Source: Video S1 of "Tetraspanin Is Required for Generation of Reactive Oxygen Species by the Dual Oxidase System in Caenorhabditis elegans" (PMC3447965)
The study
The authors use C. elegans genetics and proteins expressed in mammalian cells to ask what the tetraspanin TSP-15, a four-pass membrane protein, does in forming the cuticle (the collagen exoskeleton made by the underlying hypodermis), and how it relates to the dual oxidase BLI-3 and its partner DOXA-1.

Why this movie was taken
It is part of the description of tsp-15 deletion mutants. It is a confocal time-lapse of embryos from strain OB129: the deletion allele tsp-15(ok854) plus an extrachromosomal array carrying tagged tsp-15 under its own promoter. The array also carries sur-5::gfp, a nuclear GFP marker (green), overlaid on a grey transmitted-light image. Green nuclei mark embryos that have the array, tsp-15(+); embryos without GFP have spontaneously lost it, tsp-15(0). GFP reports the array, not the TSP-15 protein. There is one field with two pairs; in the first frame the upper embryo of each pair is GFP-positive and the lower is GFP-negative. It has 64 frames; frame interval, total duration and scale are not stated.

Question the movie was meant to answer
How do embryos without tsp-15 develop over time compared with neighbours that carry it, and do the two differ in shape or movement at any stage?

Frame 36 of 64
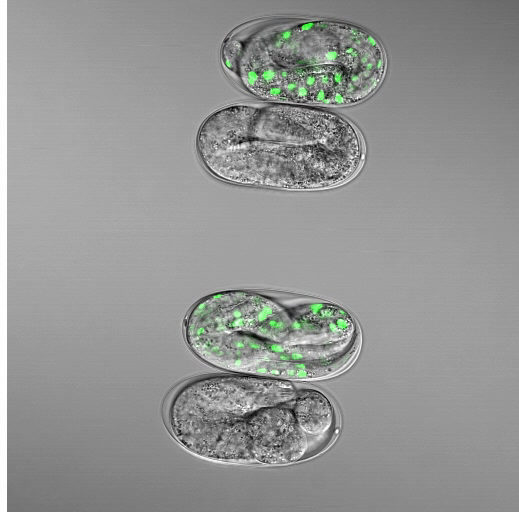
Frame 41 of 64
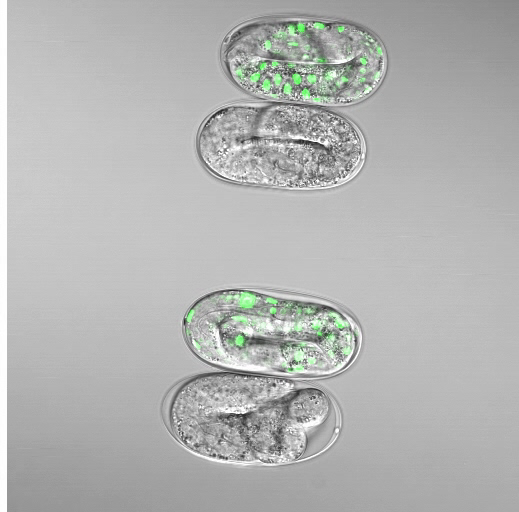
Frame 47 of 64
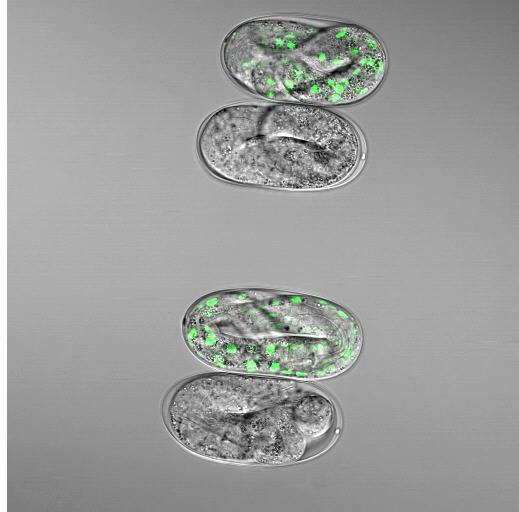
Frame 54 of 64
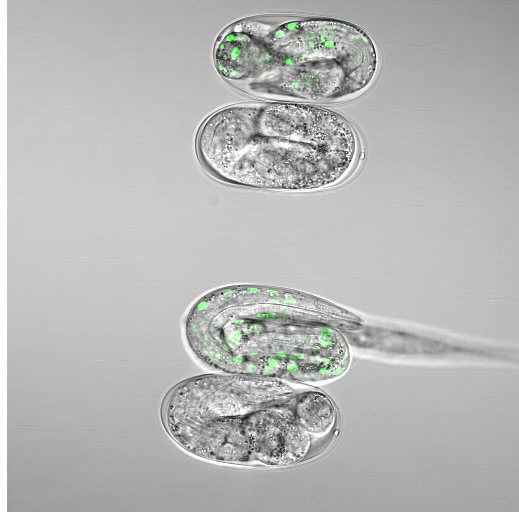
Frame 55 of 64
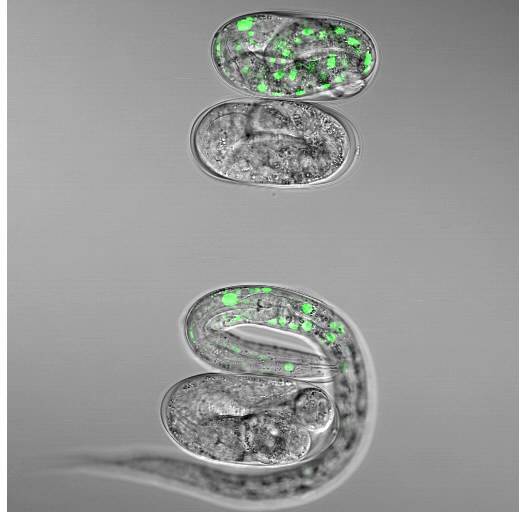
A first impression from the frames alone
The head and pharynx may be near full length while the trunk is short, so shortening may be uneven along the body. Seen: fine lines mark a blunt mouth-like tip at the end of one broad segment. That segment runs back to the far pole, and lengthwise lines continue around the bend to a three-pronged figure in the next segment. If these belong to one pharynx, its path is roughly one eggshell length. The granular, probably intestinal, tissue and end lobe then occupy only the remaining quarter or so of the visible plane. Known: the larval pharynx is only a minor fraction of body length. Inference: the pharynx, with its own basement membrane and cuticle, may elongate and keep its length while the trunk fails to lengthen or retracts. The notes treat shortening as uniform. Folds out of focus could hide posterior length.

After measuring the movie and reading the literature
Collapsed worm embryo keeps most pharynx length
In the one worm embryo lacking tsp-15 in which the feeding tube could be traced, that tube is about three quarters or more as long as in its hatched sibling while the visible body behind it is a short, fat mass, but a single focal plane cannot show whether more body is hidden.

What is missing comes first. There is one focal plane, one sibling for comparison, and a traceable pharynx in only 1 of 2 null embryos. Neither pharynx nor trunk could be measured before the collapse, so when any unevenness arose is unknown.

Within those limits the first reader's anatomy holds. A blunt striped tip is seen from frame 36. Lines follow the head segment round the left pole, and in frame 46 a thin line passes through the three-pronged grinder to the gut boundary. The rescued neighbour, hatching in frame 55, lies in the same pose with its grinder in the matching place.

'Near full length' is too strong. The null pharynx measures about 200 px against 244-256 px in the sibling, or 0.78-0.82, and lower still with the tip position of frame 38. The pharynx is also not a minor part of a hatchling: about a third of this sibling's body, as in published values of about 60 of 200 um. It still fills about 62-65% of the null's visible path. The granular trunk is 48-57 px wide against about 42 px for the head, and a crude volume budget allows 207-349 px of trunk where shortening by the pharynx's own factor would need about 400 px. These favour uneven shortening.

Other measurements do not. From frame 28 both the trunk edge and the pharynx-gut boundary are nearly still, so trunk shortening was not caught while the pharynx was visible. At frame 20 the boundary match is poor and 9 px off. A texture test for the gap behind the trunk failed. Hidden folds remain the main rival; the authors themselves needed another focal plane to show a protrusion.

The paper reports that null embryos elongate, then shrink. Figs 2, 3 and S1 show thick, lobed nulls without proportions. The nearest paper I opened shows bli-4 nulls elongating and then retracting, like sqt-3; another models the pharynx as a spring stretched by the elongating epidermis. What is left as new is only that shortening may be uneven along the body.

Verdict: structures confirmed in 1 embryo; full-length pharynx not supported; truly uneven final shortening about 50% likely; unevenness arising in retraction, less so. Cause untested. Three-dimensional imaging with pharynx and gut markers through the collapse would decide.

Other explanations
1. Trunk hidden out of plane, proportions nearer normal (about 35%). For: single plane; Fig S1C needed another focal plane to show a protrusion; the lobe is a cut fold; the tip shifts between frames 36 and 38. Against: trunk wider than head; crude volume bound.
2. Uniform retraction, with the pharynx's normal large share misread as excess (about 10%). For: pharynx about a third of the sibling's body, published about 60 of 200 um at hatching, so 'minor fraction' understates it. Against: 62-65% of visible path is about twice that share.
3. Trunk never reached full length, or unevenness existed before collapse (overlaps with the best explanation; cannot be excluded). For: no baseline length; no trunk shortening measured from frame 28 on. Against: folded, shell-filling body in frames 11-19; authors state normal elongation.
4. Lines are cuticle furrows or muscle rather than one pharynx (about 5-10%). Against: line meets the grinder, and the layout matches the sibling's.
5. Drift, GFP bleed or splicing: unlikely; drift was registered, the red channel was used, and the figure persists over about 30 frames.

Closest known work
Nearest: PMC10538796 (passages opened): bli-4 nulls elongate, then retract and collapse as cuticle replaces pre-cuticle, likened there to sqt-3. Same: late retraction from a cuticle defect. Differs: no head, pharynx or trunk lengths in the passages read. Left as new: only the possible unevenness along the body, in 1 embryo.
PMC4395870 (passages opened): spring-and-cylinder model; reversal of elongation in mec-8; sqt-3(e2117ts) lowers keyhole depth from about 8-10 to 4-6 um. Same: pharynx coupled to body elongation. Differs: measures the keyhole, not pharynx or trunk length in the passages read.
PMC4856095 (passages opened): pharynx about 60 um at hatching in a body of about 200 um; pharynx and body length can differ. Differs: larvae and adults, basement-membrane mutants.
PMC10661912 (passages opened): pharynx-to-body scaling by YAP-1 in larvae.
PMC1904197, PMC9674971: abstracts only. Priess and Hirsh 1986: seen only as a citation.

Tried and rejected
- My earlier claim that the trunk edge drew back about 25 px past a fixed boundary: dropped. Tissue at the right pole before frame 25 cannot be assigned to the trunk edge, and later movement is small.
- Texture test for the trunk-shell gap: failed.
- Template tracking at frame 20 (and grinder before 28): low correlations, 0.23-0.48; boundary 9 px off at frame 20. Left bend drifts up to 12 px late, low correlation.
- Younger null averaged: no pharynx traceable.
- Sibling pharynx while still unhatched, frame 53: ambiguous, discarded. First sibling traces ran off-centre and were redone.
- Length of either null before collapse: overlapping folds.
- Fig 2 ok881 embryo as a second case: line too incomplete.
- Searches found no direct report of uneven shortening.

